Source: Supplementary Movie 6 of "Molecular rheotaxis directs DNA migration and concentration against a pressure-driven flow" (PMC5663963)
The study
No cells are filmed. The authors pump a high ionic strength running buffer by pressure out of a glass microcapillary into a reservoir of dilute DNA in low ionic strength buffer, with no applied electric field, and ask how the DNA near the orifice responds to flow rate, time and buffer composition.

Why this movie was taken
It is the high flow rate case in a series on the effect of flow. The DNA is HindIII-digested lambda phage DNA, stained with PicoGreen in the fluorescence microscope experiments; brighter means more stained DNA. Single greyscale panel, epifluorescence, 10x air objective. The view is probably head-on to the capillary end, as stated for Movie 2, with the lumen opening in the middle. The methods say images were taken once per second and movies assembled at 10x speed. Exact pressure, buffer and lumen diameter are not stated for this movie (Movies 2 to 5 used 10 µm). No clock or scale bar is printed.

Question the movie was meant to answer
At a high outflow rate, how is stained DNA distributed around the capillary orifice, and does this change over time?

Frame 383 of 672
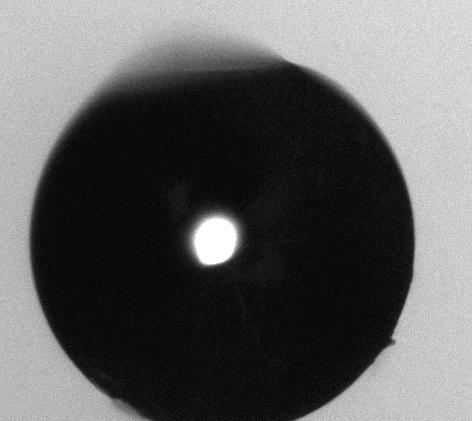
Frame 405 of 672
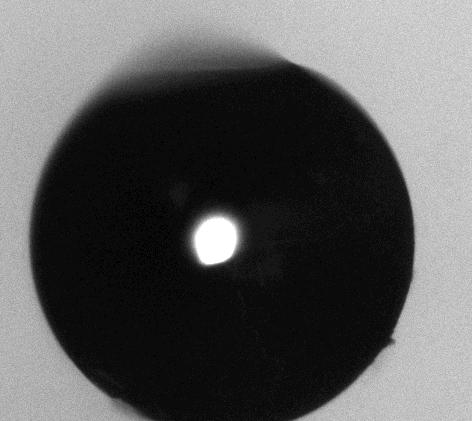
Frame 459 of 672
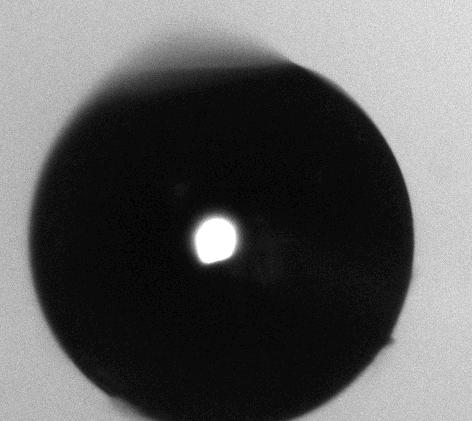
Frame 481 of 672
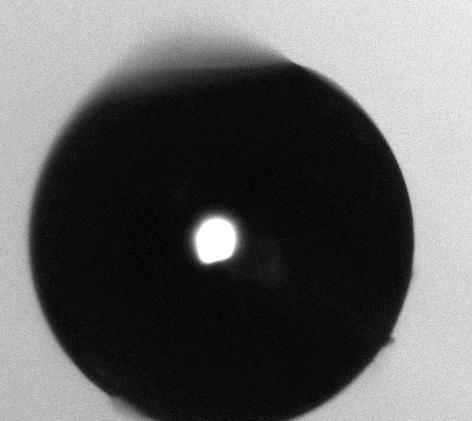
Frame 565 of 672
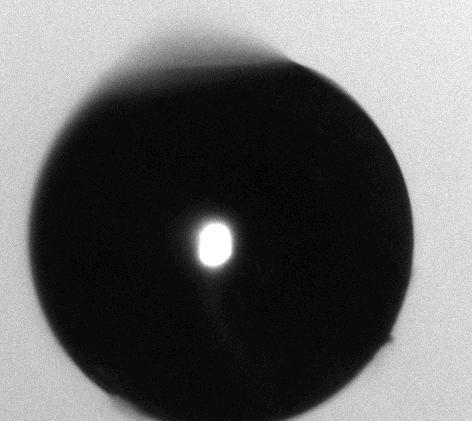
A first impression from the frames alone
The escape stream turns one way for minutes, before, during and after the trap fails. Frames show the stream keep one sense of rotation while rim and notch stay almost fixed. It lies between the blurred sector and the notched side near 383, roughly perpendicular to the patch near 422 to 441, close to the notch by 481, past it by 556, and further round by 597. The later cone turns in the same sense. Pure radial outflow plus diffusiophoresis from a symmetric mouth has no preferred direction, so something must choose and turn it. Inference: a weak reservoir cross-flow (buoyancy of the salty buffer, evaporation or residual mixing) rotates slowly, or the jet itself precesses. Steady one-way rotation before loss could be an early sign that the trap is failing.

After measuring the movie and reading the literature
DNA stream swings around capillary mouth, but reverses
In one movie, a faint stream of DNA leaking from the clump at a capillary mouth swept clockwise through nearly half a turn before and while the clump was torn off, but earlier in the same movie a stream swept the other way without any loss, so the turning is not one-way and is not shown to be a warning sign.

The cause could not be tested: these files contain no tracer beads, pressure record or density control. What follows separates what is seen from what is inferred, from one movie with one detachment.

DNA gathers at the mouth of a capillary because salty outflow sets up an ion gradient that draws DNA in against the current. The paper reports that at high flow the clump is infrequently dislodged. The first reader saw its escape stream turn one way throughout.

The late turn is seen. From frame 371 to 621 the stream moves 163 to 179 degrees clockwise in 3 of 3 rings around the mouth. Its ordered clockwise steps were matched by 0 of 200 shuffled sequences in each ring, though total angle alone was matched by 1 to 11. The glass rim moves no more than about 2.5 pixels.

The one-way claim fails. From frame 25 to 111 a stream turned anticlockwise by 75 to 89 degrees; 12 of 12 tracker settings agree in the outer two rings, but only 3 of 6 in the inner ring, where a fixed bright patch interferes. Between about 190 and 380 two weak arms wandered. The clump stayed about the same size during that first sweep and then grew until frame 401, so turning did not foretell loss there. The later cone is a second structure whose centre drifts clockwise by 27 degrees while its tip stays put.

In 0 of 3 other head-on outflow movies did the direction circulate; it wandered back and forth within 77, 76 and 32 degrees. The no-flow movie had no stream.

The preferred reading, at about 55 percent, is a weak and slowly drifting flow in the reservoir. Several measurements weaken it. The clump barely moved during the early sweep, and from frame 501 it shifted ahead of the stream by about 25 to 40 degrees until they met near 581. Outer parts of the stream trail inner parts in the early sweep, but only at the start and end of the late one. Two arms do not fit a single uniform current, and background brightness gave no direction. Convection made by the salty outflow is therefore a serious rival at about 25 percent; the published model neglects natural convection. Jet precession is unlikely because the sense reverses.

The figures opened show no stream angle, and no search returned one. The nearest paper opened is the source itself. What remains new is a description of direction in a single event, of an ordinary kind.

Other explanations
1) Convection fed by the salty outflow and accumulating DNA, turning slowly (about 25%). For: gradual, non-uniform, ends in detachment. Against: nothing decisive; needs a density-matched control, not available.
2) Intrinsic jet or clump precession (about 8%). For: late speed near-steady (-0.51 to -0.67 deg/frame). Against: reversal within the movie; no rotation in 3 of 3 other outflow movies; inertial precession not expected at low Reynolds number (established knowledge).
3) Local change at the mouth (debris, partial clog, pressure drift) (about 8%). For: clump shrinks from about frame 400 and shifts on its own bearing. Against: rim still; pressure not logged, so untested.
4) Imaging artefact (about 4% for the late sweep). Fixed patches near 140 and -25 deg stay put while the stream passes; the 140 patch does disturb inner-ring tracking of the early sweep.
Separate claim, early warning of failure: not supported. For: shrinkage starts near 401, about 20-30 frames after the sweep begins (n = 1). Against: the early sweep was followed by growth; Movie 4 swings about 76 deg without loss.

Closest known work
Nearest opened: PMC5663963 (source): same event, detachment at high flow; left as new is only the measured direction history of the stream (late clockwise, early anticlockwise) and the clump's separate bearing. PMC7214416 (opened, passages): particles trapped where salt-driven particle and fluid motions oppose; confined nanochannels, no escaping stream or rotation in the passages read. Abstract openings only, not opened: PMC10416570 and PMC9686125 (diffusiophoretic accumulation in channels or grooves), PMC6190045 and PMC6190468 (vortices at nanochannel mouths, but voltage-driven). Eight searches returned no match in their listed results. That plumes follow drifting currents is established knowledge.

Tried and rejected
Capillary motion as cause of the late sweep: rejected. Duplicate or spliced frames: none among decoded frames; biggest changes at frames 1 and 101. Chance bands: rejected by ordered-step shuffle test, but not by total angle alone. Tracker biased clockwise: rejected, it reports anticlockwise motion early. Cone as the same stream: rejected, both coexist about 45 deg apart. My first report said the clump held a fixed bearing near 255 deg and that both sweeps showed outer lag: corrected, the bearing drifts from about 280 to 255 and late lag is intermittent. My statement that the clump kept growing from the early sweep: corrected, it was flat with a small dip, then grew to frame 401. Not informative: random starts, background brightness.

